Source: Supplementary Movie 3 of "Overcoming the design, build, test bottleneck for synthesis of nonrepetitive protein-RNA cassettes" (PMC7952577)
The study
The authors measure and model which RNA hairpins the phage coat proteins MCP (MS2), PCP (PP7) and QCP (Qβ) bind, then design RNA cassettes of ten differing binding sites and test them in living cells.

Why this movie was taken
It tests two cassettes in the same cell. Live human U2OS osteosarcoma cells were transiently transfected with two CMV-driven cassettes, one of MS2-type sites and one of Qβ-type sites, each designed for one coat protein, plus MCP and QCP fused to different fluorescent proteins. Red is mCherry and blue is BFP. The movie list gives MCP-BFP and QCP-mCherry, but the article gives MCP-3xmCherry and QCP-3xBFP, so which protein has which colour is uncertain. The single panel appears to merge both channels with grey transmitted light (DIC). Epifluorescence, ×40 oil objective, one Z-plane, 37 °C; the methods state 30 s between frames. No clock or scale bar is visible.

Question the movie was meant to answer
How are the red and blue signals distributed within the cell, relative to each other, and does this change over time?

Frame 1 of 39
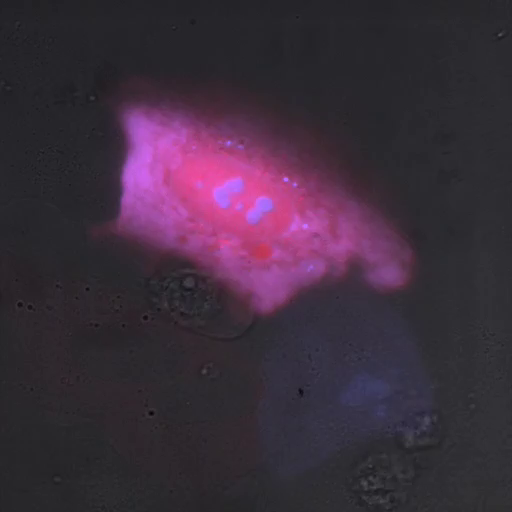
The system is a live U2OS cell making two synthetic RNAs and the two phage coat proteins meant to read them. CMV-driven transcription yields RNAs carrying ten hairpins each, one cassette of MS2-type and one of Qβ-type sites. Coat-protein dimers bind matching hairpins, so a single RNA can gather many fluorophores into a spot above the pool of unbound protein. The experiment asks whether the two cassettes can be followed separately in one cell; which coat protein carries which fluorophore is unsettled.

At the start, the central cell expresses both fusions strongly, and they are partitioned differently. Both fill the cytoplasm, but mCherry dominates the nucleoplasm, whereas BFP is concentrated in two lobed intranuclear bodies and a few smaller ones, where mCherry drops by roughly 40%. Their shape suggests nucleoli, where a basic fusion protein could bind ribosomal RNA. Cassette RNA need not be involved: in the study's negative-control movie, QCP-BFP also marks intranuclear bodies without a matching cassette, while MCP-BFP in another movie stays out of the nucleus. That makes QCP the likelier BFP partner here, on one cell each. Small BFP-rich puncta lie in the cytoplasm near the nucleus, and are candidate RNA–protein particles, but aggregates or vesicles are possible. A larger, rounded body beside the nucleus is rich in mCherry but holds only about half the surrounding BFP. It is perhaps a lysosome, since mCherry resists acid and proteolysis there (PMC3931630), or an aggregate. The neighbours show only faint BFP or mCherry, consistent with the uneven plasmid uptake of transient transfection.

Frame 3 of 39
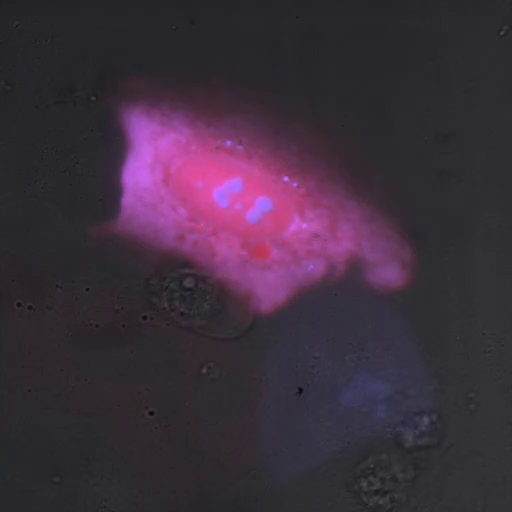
Over a single acquisition step, about 30 seconds because each image is shown in two successive frames, the cell keeps its two fusions partitioned as before, while its small cytoplasmic mCherry bodies rearrange. BFP remains concentrated in the same lobed intranuclear bodies, with no visible fusion or splitting, as expected of nucleoli: these are stable as structures even though, in other work, their components exchange rapidly with the nucleoplasm (PMC7140423).

Most of the BFP-rich cytoplasmic puncta also hold their places, including the pair beside the nucleus. Freely diffusing single mRNPs could typically wander a micrometre or more in this time, so these puncta are probably tethered or larger assemblies, or sit on or in a slow organelle. By contrast, a small mCherry-rich cluster between the nucleus and the cell edge breaks up or moves away, leaving scattered specks, while the large mCherry body beside it stays put. Motor-driven endosomes or lysosomes could do this, though movement out of the single focal plane is also possible. The two signals therefore mark mostly separate structures with different mobility.

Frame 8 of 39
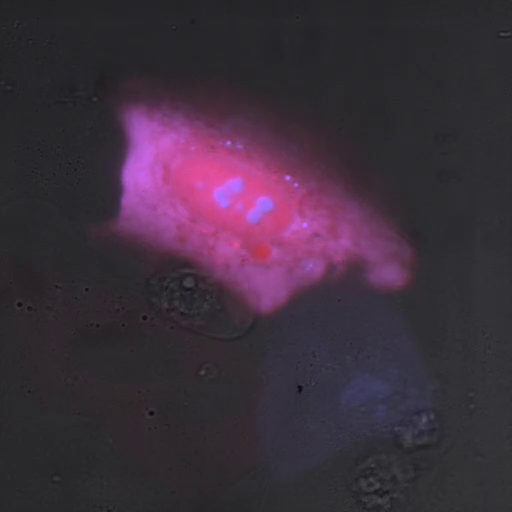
The cell keeps its two fusions separated over about a minute (two acquisition steps), while a set of small mCherry-rich bodies becomes distinct in the cytoplasm between the nucleus and the nearby cell edge. They are faint at the start and brighten in both steps, shifting slightly, while the large mCherry body beside them stays put. Their discrete, scattered form fits endosomes or lysosomes carrying mCherry, though mCherry-labelled RNA particles remain possible. Several sharpen together, so vesicles moving into the focal plane, or a slight focus change, explain this more simply than new assembly. This also weakens my earlier reading that the small cluster broke up, since it may only have left focus.

The BFP puncta along the nucleus keep their arrangement, shifting by only a small fraction of the nuclear length, which strengthens the case for anchored or large assemblies. The nucleolus-like bodies keep their shape and BFP enrichment, as expected if BFP fusion binding and release there are near steady state.

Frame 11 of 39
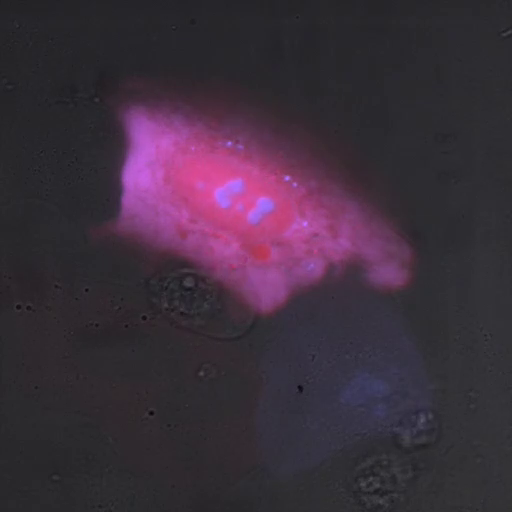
The cell keeps reshuffling its small mCherry-rich bodies over about a minute, while its BFP-marked structures stay fixed. A bright mCherry body beside the large one is gone from its place within the first 30 seconds, and a distinct spot nearer the cell edge then persists. If these are the same body, it moved about a sixth of the nuclear length, a few micrometres, a pace that motor-driven endosomes or lysosomes easily reach, but the sampling is too sparse to prove identity, and another spot appears nearer the nucleus at the same time. By the end, mCherry signal beside the nucleus forms a short streak, perhaps vesicles lined up on a microtubule or a tubular endosome.

The BFP puncta stay sharp and in place throughout, so a focus change across the whole cell, which I favoured last time, explains this less well than vesicles moving individually, some perhaps in depth. The nucleolus-like bodies and the large mCherry body hold their form and position. Neither signal shows clear transfer into the other's structures.

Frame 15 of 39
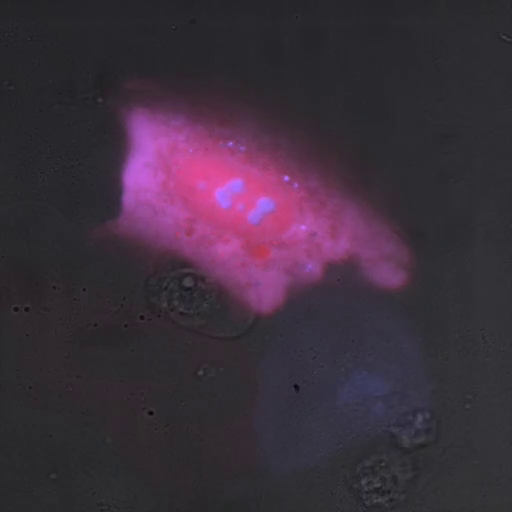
The cell again rearranges its small mCherry-rich bodies over about a minute, while its nuclear partition holds. The streak beside the nucleus and the spot nearer the cell edge vanish together in the first of two steps. By the end, a few small mCherry specks lie farther along the cytoplasm, beside a darker, rounded body that may be a vesicle excluding the fusions. Such turnover fits endosomes or lysosomes, but in the same step a BFP cluster near the lower edge sharpens, so a small focus change probably contributes. I was too quick to set that aside last time, and the missing bodies need not have travelled or dissolved.

In that step the BFP punctum at the lower end of the nucleus also jumps by about 3% of the nuclear length, while the pair along the upper nuclear edge barely moves. It may be less firmly held than the pair, though the same focus change could add to the shift. The nucleolus-like bodies keep their arrangement, as does the large mCherry body apart from a slightly less round outline. The stable nuclear pattern continues to fit steady-state retention, though it cannot show whether cassette RNA or ribosomal RNA holds the BFP fusion there.

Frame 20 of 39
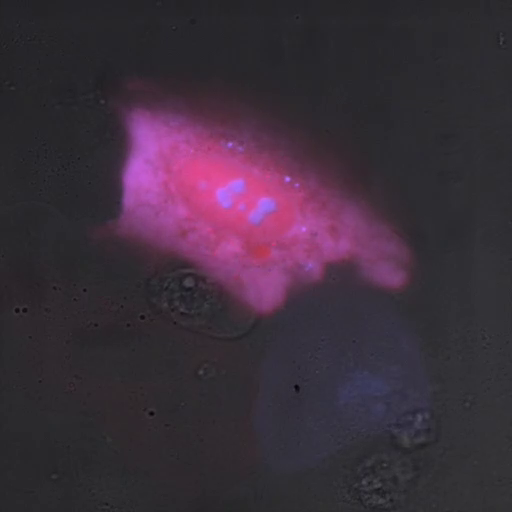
The cell keeps its two fusions in the same separate places for another minute or so, with turnover confined to small bodies in the cytoplasm. The nucleolus-like bodies hold their lobed outlines and BFP enrichment, and the main BFP puncta along the nucleus keep their spacing. A free particle would be unlikely to do this for so long, so tethering or large assemblies remain the better reading.

Below the nucleus, the dark vesicle-like body persists for the first 30 seconds, then fades, and the mCherry specks around it give way to others closer to the nucleus. A compact mCherry speck sits against the margin of the large mCherry body throughout, perhaps a small endosome or lysosome docked there or merely lying over it. Beside the large body, a rounded patch rich in both fusions becomes clearer, probably cytoplasm outlined by organelles that exclude them rather than a new RNA assembly. Its mixed signal alone is not evidence that the two cassettes associate.

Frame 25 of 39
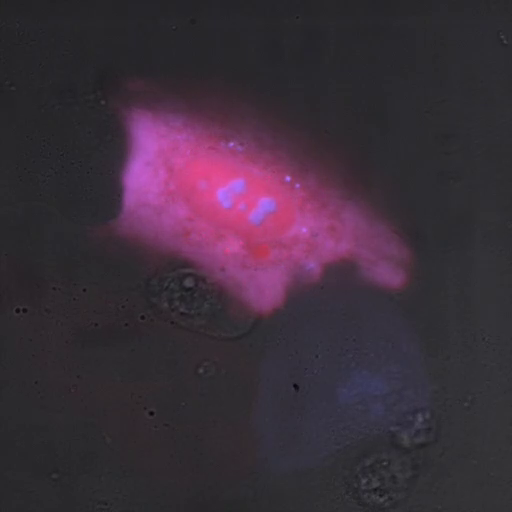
The cell keeps BFP and mCherry partitioned through another minute and a half, and again only its small mCherry-rich bodies turn over. The specks below the nucleus fade early in the interval. A compact mCherry speck then appears inside the mixed patch beside the large mCherry body and stays in place, and a second joins it 30 seconds later, while the patch itself becomes less distinct. Endosomes or lysosomes arriving one after another, or entering the focal plane, could explain this. New RNA–protein assembly is less likely, because the first speck appears at full contrast rather than brightening gradually, though 30-second sampling could miss a fast rise. The patch's fading fits my view that it was cytoplasm outlined by organelles.

The large mCherry body looks rounder and more compact but does not visibly exchange material with the specks. The BFP puncta along the nucleus and the nucleolus-like bodies hold their arrangement, and the BFP cluster near the lower edge only weakens slightly. No BFP punctum gains a clear mCherry partner, so the frames still give no sign of the two cassettes associating.

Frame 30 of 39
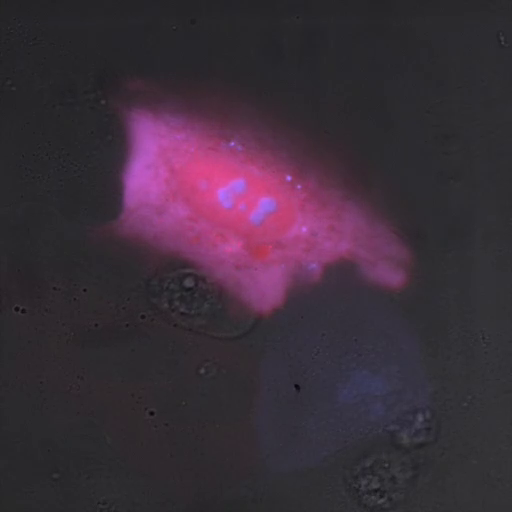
The cell's large mCherry body becomes irregular in outline over about a minute, and the change is local. It is compact at first, but from the middle of the interval a mCherry speck stands out at its margin, much as one did a few steps earlier, and stays to the end. If the body is a lysosome or autolysosome, this could be a smaller endosome or lysosome docking, or a bud forming. Vesicles merely overlapping it in depth would look the same in epifluorescence, and its mCherry content does not visibly change. An inert aggregate now seems somewhat less likely, though not excluded.

The specks in the neighbouring patch persist with small shifts, so that cluster has lasted about a minute and a half, longer than most earlier ones. Close to the nucleus, a ring-like outline becomes clearer, perhaps a vesicle.

The BFP puncta along the nucleus and the nucleolus-like bodies keep their positions and enrichment, and mCherry still fills the nucleoplasm around them. The remodelling of mCherry bodies therefore proceeds without any visible response from the BFP structures.

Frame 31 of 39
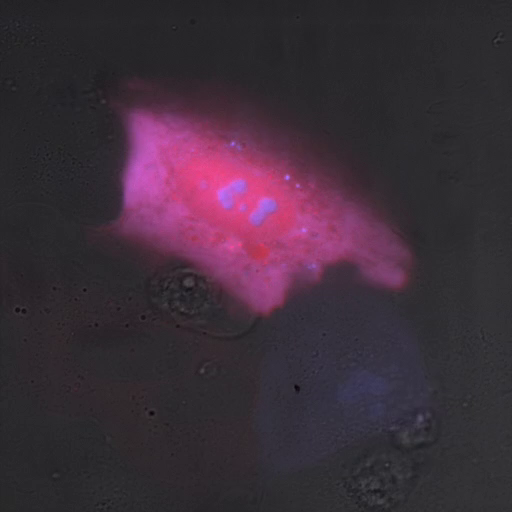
Within a single 30-second step many more small mCherry-rich specks become visible, along the near side of the nucleus and across the far cytoplasm, while the cell's nuclear partition is unchanged. This is probably not a cellular event: fine grain sharpens at the same moment in the nucleoplasm and in the empty background, as it does when compressed video is refreshed, and the background particles show no comparable change of focus. Some specks are likely to be endosomes or lysosomes that the preceding images smoothed away. Nothing here supports a burst of RNA–protein assembly.

The ring-like outline beside the nucleus breaks up into specks in the sharper image, so it may be several vesicles side by side. The mCherry specks in the neighbouring patch and at the margin of the large body remain, so their presence there spans this change and the docking or overlap reading stays open.

The nucleolus-like bodies keep their lobes, and the main BFP puncta shift only slightly without gaining clear mCherry partners. Their persistence shows that they do not depend on this change in image detail.

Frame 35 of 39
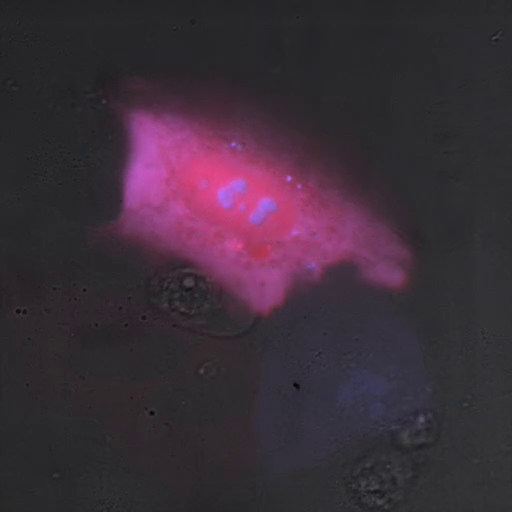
The widespread small mCherry specks largely disappear from view over about a minute, thinning in each of two steps. They fade together on both sides of the nucleus while fine grain also falls in the empty background, so loss of image detail explains this better than vesicles dissolving or leaving. The stronger specks tell more: those in the patch beside the large mCherry body gather into one bright spot, and a speck at the body's margin stays throughout, as a docked or overlapping endosome or lysosome would. The ring-like outline beside the nucleus is still recognisable.

One BFP punctum at the lower end of the nucleus is the cell's clearest change. It holds its place in the first step, then a fainter, elongated spot appears about 7% of the nuclear length away, closer to the nucleus, with only a trace left where it was. It is perhaps the same particle after a short displacement, or another entering focus. Not every BFP particle need be firmly tethered, then, although the pair along the upper nuclear edge barely shifts. The nucleolus-like bodies keep their BFP enrichment, and the two signals still show no clear convergence.

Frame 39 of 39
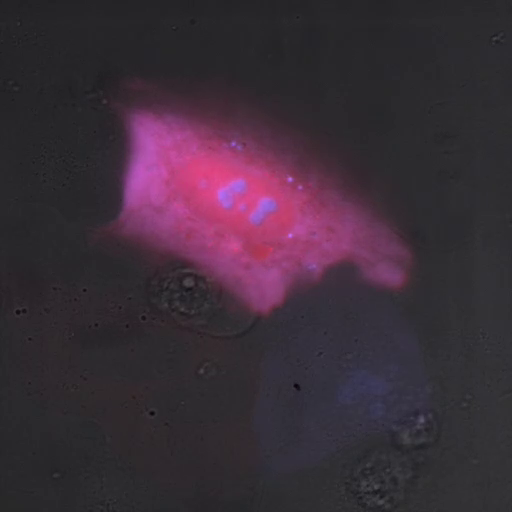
The cell ends the movie with its two fusions still apart, and the wandering BFP particle at the lower end of the nucleus settles. Its faint, elongated spot is caught in only one image, then gives way in one step to a compact, brighter punctum about 5% of the nuclear length farther along and nearer the nuclear edge, which keeps its place for the last 30 seconds. This is probably one particle shifting a short distance and coming into focus, then being held again, as with RNA–protein assemblies or organelle-bound particles that move intermittently. Two particles swapping in depth remain possible.

In that same step the bright mCherry spot beside the large body dims into a short streak, and the speck at the body's margin stands out as a bright lobe by the end, as continuing endosome or lysosome turnover could produce.

Over the 20 distinct images, about 9.5 minutes at 30 seconds each, the nucleolus-like bodies stayed BFP-rich and no BFP punctum acquired a clear mCherry partner. That fits separate binding of the two cassettes, but without RNA-free controls in this two-colour cell cannot prove it.

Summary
The U2OS cell makes MS2-type and Qβ-type cassette RNAs plus MCP and QCP fusions, whose dimers should gather fluorophores on matching hairpins. The 39 frames hold only 20 distinct images, nearly all shown twice, so the movie spans about 9.5 min at 30 s per image. Throughout, the cell keeps the fusions partitioned: both fill the cytoplasm, mCherry dominates the nucleoplasm, and BFP concentrates in lobed, nucleolus-like bodies, where mCherry is reduced, and in a few puncta near the nucleus. Retention by RNA is plausible but unproven; companion movies favour a cassette-independent cause for the nuclear bodies.

Most BFP puncta hold their places, suggesting tethering or large assemblies. One at the lower nuclear end makes a small jump at about 3 min, shifts again at about 8.5 min by about a tenth of the nuclear length in two steps, then settles as a compact spot by about 9 min. The small mCherry bodies change between many images and are best read as endosomes or lysosomes. Their apparent spread at about 7.5 min and later fading mostly follow a change in image detail, not the cell. The large mCherry body, which holds only about half the surrounding BFP, persists, often with a small speck at its margin. No BFP punctum gains a clear mCherry partner.

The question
Partly answered. The two signals overlap diffusely in the cytoplasm but mark mostly separate structures: BFP the nucleolus-like bodies and puncta, mCherry the nucleoplasm, the large body and the small changing bodies. Frames 1, 11, 20, 31 and 39 show this partition as stable. Change is confined mainly to the stronger small mCherry bodies (frames 3, 11, 15, 25), the lower BFP punctum (frames 15, 35 and 39) and a gradual fall in BFP brightness. Only one strongly co-expressing cell is shown, in one plane, merged, with uncertain colour assignment and no RNA-free control. The movie therefore cannot show which bodies contain cassette RNA, or prove that each coat protein binds only its own cassette.

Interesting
First, the neighbour with faint BFP and little visible mCherry also has BFP-rich bodies, probably nucleolar. In the study's other movies QCP-BFP marks intranuclear bodies both with its cassette and in the negative control, while MCP-BFP is kept out of the nucleus. The BFP fusion here may therefore be QCP, accumulating in nucleoli without cassette RNA, perhaps by binding ribosomal RNA. Moderately sure, from one cell per movie; test by expressing each fusion without a cassette, co-staining fibrillarin or nucleolin, and mutating its RNA-binding surface.

Second, between frames 1 and 39 the BFP puncta along the upper nuclear edge shift by about 3–4% of the nuclear length in the same direction as the nucleolus-like bodies, which move about 2%, while the large mCherry body does not follow. They may be tethered to the nuclear envelope or a perinuclear organelle. Low confidence, as the shift is small; test with a lamin marker, tracking, cassette FISH and cytoskeletal drugs.

Third, BFP falls in every compartment measured: by about 35% in the cytoplasm near one cell edge, 24% in the nucleoplasm and 15% in the nucleolus-like bodies, and by roughly a quarter in the neighbour, while nucleoplasmic mCherry falls only about 3%. Bleaching is the likeliest cause. The edge cytoplasm also loses about 14% of its mCherry, so thinning there may add, and tighter retention or exchange may slow the loss in the nuclear bodies. Moderate confidence in bleaching, low for the rest; test by separate-channel quantification, varied illumination and FRAP.

